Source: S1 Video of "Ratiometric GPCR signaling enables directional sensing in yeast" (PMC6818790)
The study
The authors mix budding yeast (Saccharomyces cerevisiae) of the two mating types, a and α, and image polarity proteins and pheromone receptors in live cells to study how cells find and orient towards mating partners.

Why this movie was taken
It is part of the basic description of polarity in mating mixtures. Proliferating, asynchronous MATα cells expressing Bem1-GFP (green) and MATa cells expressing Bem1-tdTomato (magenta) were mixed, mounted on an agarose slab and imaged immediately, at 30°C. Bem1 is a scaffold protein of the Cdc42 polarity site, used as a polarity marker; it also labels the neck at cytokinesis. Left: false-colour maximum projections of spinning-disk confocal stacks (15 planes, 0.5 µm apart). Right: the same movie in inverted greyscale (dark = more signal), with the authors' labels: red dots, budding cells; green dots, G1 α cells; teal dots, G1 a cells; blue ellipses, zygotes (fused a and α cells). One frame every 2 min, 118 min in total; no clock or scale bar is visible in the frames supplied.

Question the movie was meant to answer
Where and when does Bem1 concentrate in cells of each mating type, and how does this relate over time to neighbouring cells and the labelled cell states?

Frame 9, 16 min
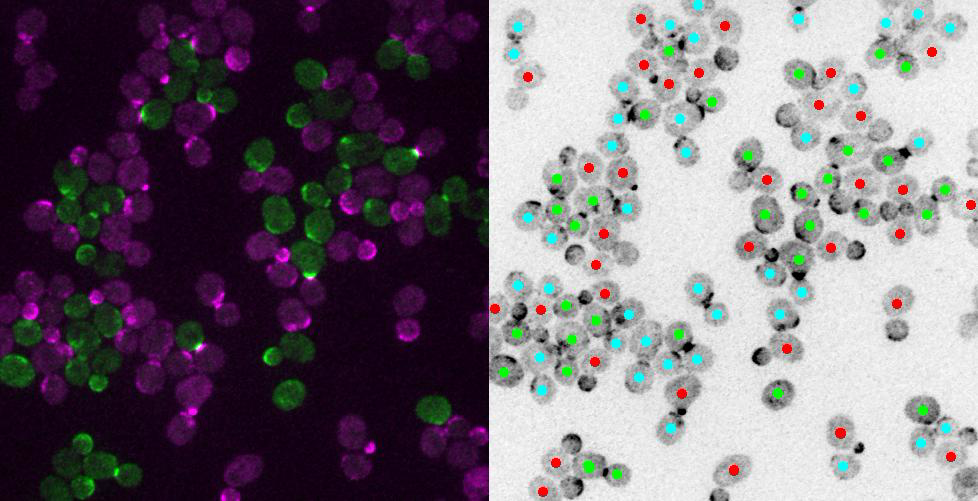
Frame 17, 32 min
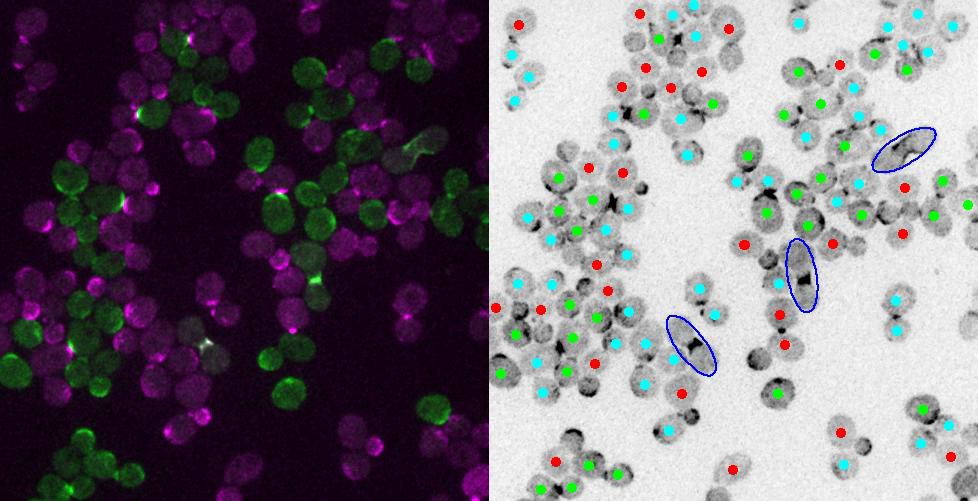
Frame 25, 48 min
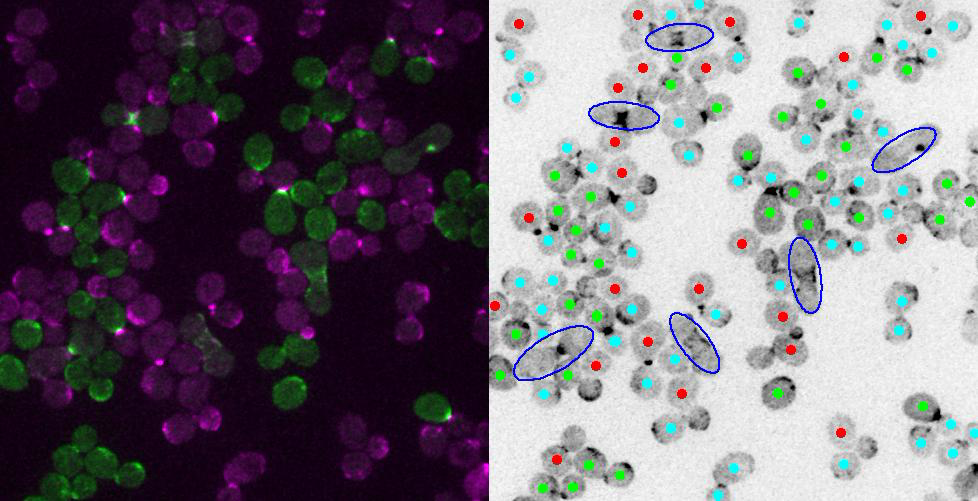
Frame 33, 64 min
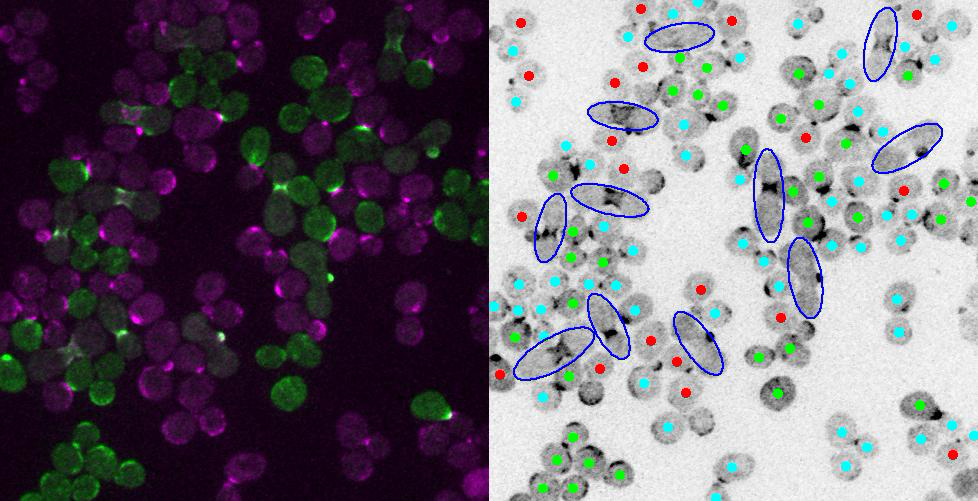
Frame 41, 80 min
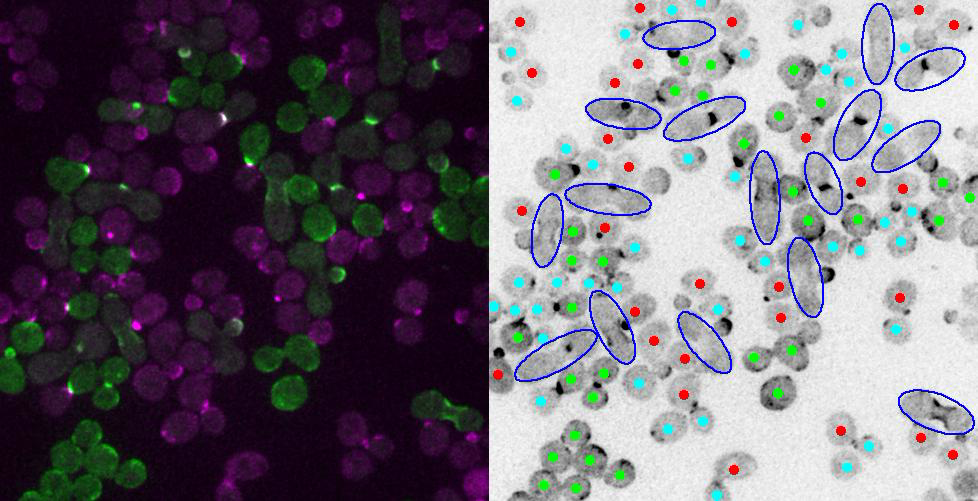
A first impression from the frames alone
Α cells build Bem1 patches against a cells that are still budded, close to the bud neck, before the a cell divides. Seen: at 10–20 min the uppermost α cell keeps Bem1 on the side facing a budded a cell, near the mother–bud boundary, and at 20 min the α cell below also shows Bem1 against it. That a cell is scored G1 by 22 min. Later, another α cell builds a strong patch from about 92–94 min beside an a cell scored budded until 106–108 min. This patch sits near the a cell's mother–bud boundary and then spans the cleft between the two newborn a cells. Known: budded, high-CDK cells respond poorly to pheromone, and secretion is redirected to the neck at cytokinesis. Inference: a dividing a cell may act as an a-factor source at its neck before it can respond, so the α cell orients first and a newborn cell inherits a partner already in place. The notes describe facing patches mainly as mutual G1–G1 events. Only about three cases are visible, and crowding blurs the exact contact point.

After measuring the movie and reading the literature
Two yeast cells aim at still-dividing neighbours
In this movie two of nine measurable α yeast cells already hold their polarity patch towards the mother-bud junction of an a cell that has not finished dividing, but across all measured cells such aiming is not clearly more common than chance, and its cause was not tested.

The decisive test comes first, and it does not support a general claim. Among 15 G1 α cells near the neck of an a cell 20-8 min before its division, 5 point within 45° of that neck (chance about 4; p = 0.31). Two of nine α cells with at least four frames do so persistently, and both are ones the first reader picked. Neck, bud and mother could not be separated, and a-factor release cannot be tested in this movie.

What is seen is narrower. The uppermost α cell of the central group keeps Bem1 within 16° of the a-cell neck in 10 of 11 frames before division, then fuses with that a cell's daughter only at about 90 min. The late α cell strengthens its patch at 88 min and holds it within 32° of the neck for ten frames, before Bem1 reaches that neck at about 106 min; its own division site lies elsewhere. The third flagged cell contradicts the claim: it points 124-164° away until its neighbour's cytokinesis begins, then turns to the a mother within one frame.

The averaged angles are more favourable but fragile. Mean alignment goes from none at 40-32 min before division to about 0.27 at 20-10 min, with intervals including zero, then 0.56 in the last 8 min and 0.66 at 8-20 min after. Pooled at -20 to -8 min it is 0.39 (10 cells, p = 0.018), but 0.26 (p = 0.10) without the two flagged cells. Two α cells point nearly opposite. Dividing α necks draw no α patches, on few cells.

The source paper already poses this question (Fig 2A). It answers that cells remain indecisive until the partner is in G1, and Fig 4B shows only weak bias in first-born cells. My averages fit that picture, including strengthening around cytokinesis. The two persistent cells look like individual exceptions not discussed in the passages and figures I read; Fig 8F-G concern other cell groups. The nearest other paper opened, PMC9027094, uses partners already arrested in G1.

I put a real weak lean before division at about 45% and a neck-localised source at about 10%. A larger three-dimensional set of pairs, with the a-factor exporter imaged, would decide both. The paper's other movies cannot, because partners are unlabelled or absent (legends).

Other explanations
A. Wandering indecisive-phase patches, with the clearest cases picked (about 40%). For: 5 of 15 by count (p = 0.31), p = 0.10 without flagged cells, opposite orientation in α tracks 16 and 57 (medians 158° and 150°), third flagged cell pointing away until cytokinesis. Against: pooled cosine p = 0.018; ten consecutive aligned frames in the late α cell.

B. Contact with the a-cell pair (bud or mother surface), not the neck. For: bud and neck cosines equal (0.35, 0.32); α track 58 faces an a bud carrying Bem1 at about 30-50 min. An α cell in the cleft points at the neck whenever it points at the pair. Not excluded; preferred over a neck source.

C. Patch faces another G1 a cell. Alignment is higher (0.54) with no other G1 a cell within 20 px in the plane; a cell hidden in the projection is not excluded.

D. Old α division site. Excluded for the late cell (own neck on the left, patch at upper right); unknown for the uppermost cell, born before the movie.

E. Late labelling of division. Explains the third flagged cell and part of the last-8-min rise; cannot explain about 18-20 min in the two persistent cells.

F. Colour overlap. Unlikely: both patches are green before magenta accumulates opposite.

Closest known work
Nearest opened: PMC6818790 (source). Same: same movie type and question; first-born cells cluster Bem1 early with weak bias to the eventual partner. Differs: says stable polarisation needs a G1 partner; no partner-neck angles. Left as new: two individual cells in S1 that hold a patch towards a still-budded a cell for about 18-20 min, one unfused at the end.
PMC9027094 (opened in part): patch movement guided by a-factor and α-factor between cells already arrested in G1; states that a cell cannot stably orient towards a partner lacking a polarity site. No budded partners.
PMC7650813, PMC9394524, PMC4831791 (abstracts in search results only): a-factor mRNA at shmoo tips; RGS phosphorylation and cytokinesis in the responding cell; a-cell polarisation in gradients. None concerns a dividing partner.
No search returned orientation to a partner's bud neck, but the exploratory-polarisation partner-selection work was not in the index, so absence is weak evidence.

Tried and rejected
Count within 45°: 5 of 15 (p = 0.31) and 5 of 10 (p = 0.08), so no general claim kept. Neck versus bud versus mother: not separable. Near versus far contact: 0.28, p = 0.11. Early versus late in the same α cells: 11 cells, 7 rise and 4 fall. Far α cells at -40 to -22 min gave -0.30 to the neck, unexplained. Reverse test, G1 a cells towards dividing α necks: 0.21 +/- 0.17, 3 cells before division, too few; 0.50 +/- 0.17, 5 cells after; a-neck control 0.06 before, -0.30 after. Several windows and limits were tried without correction, so p values of 0.02-0.05 are only suggestive.

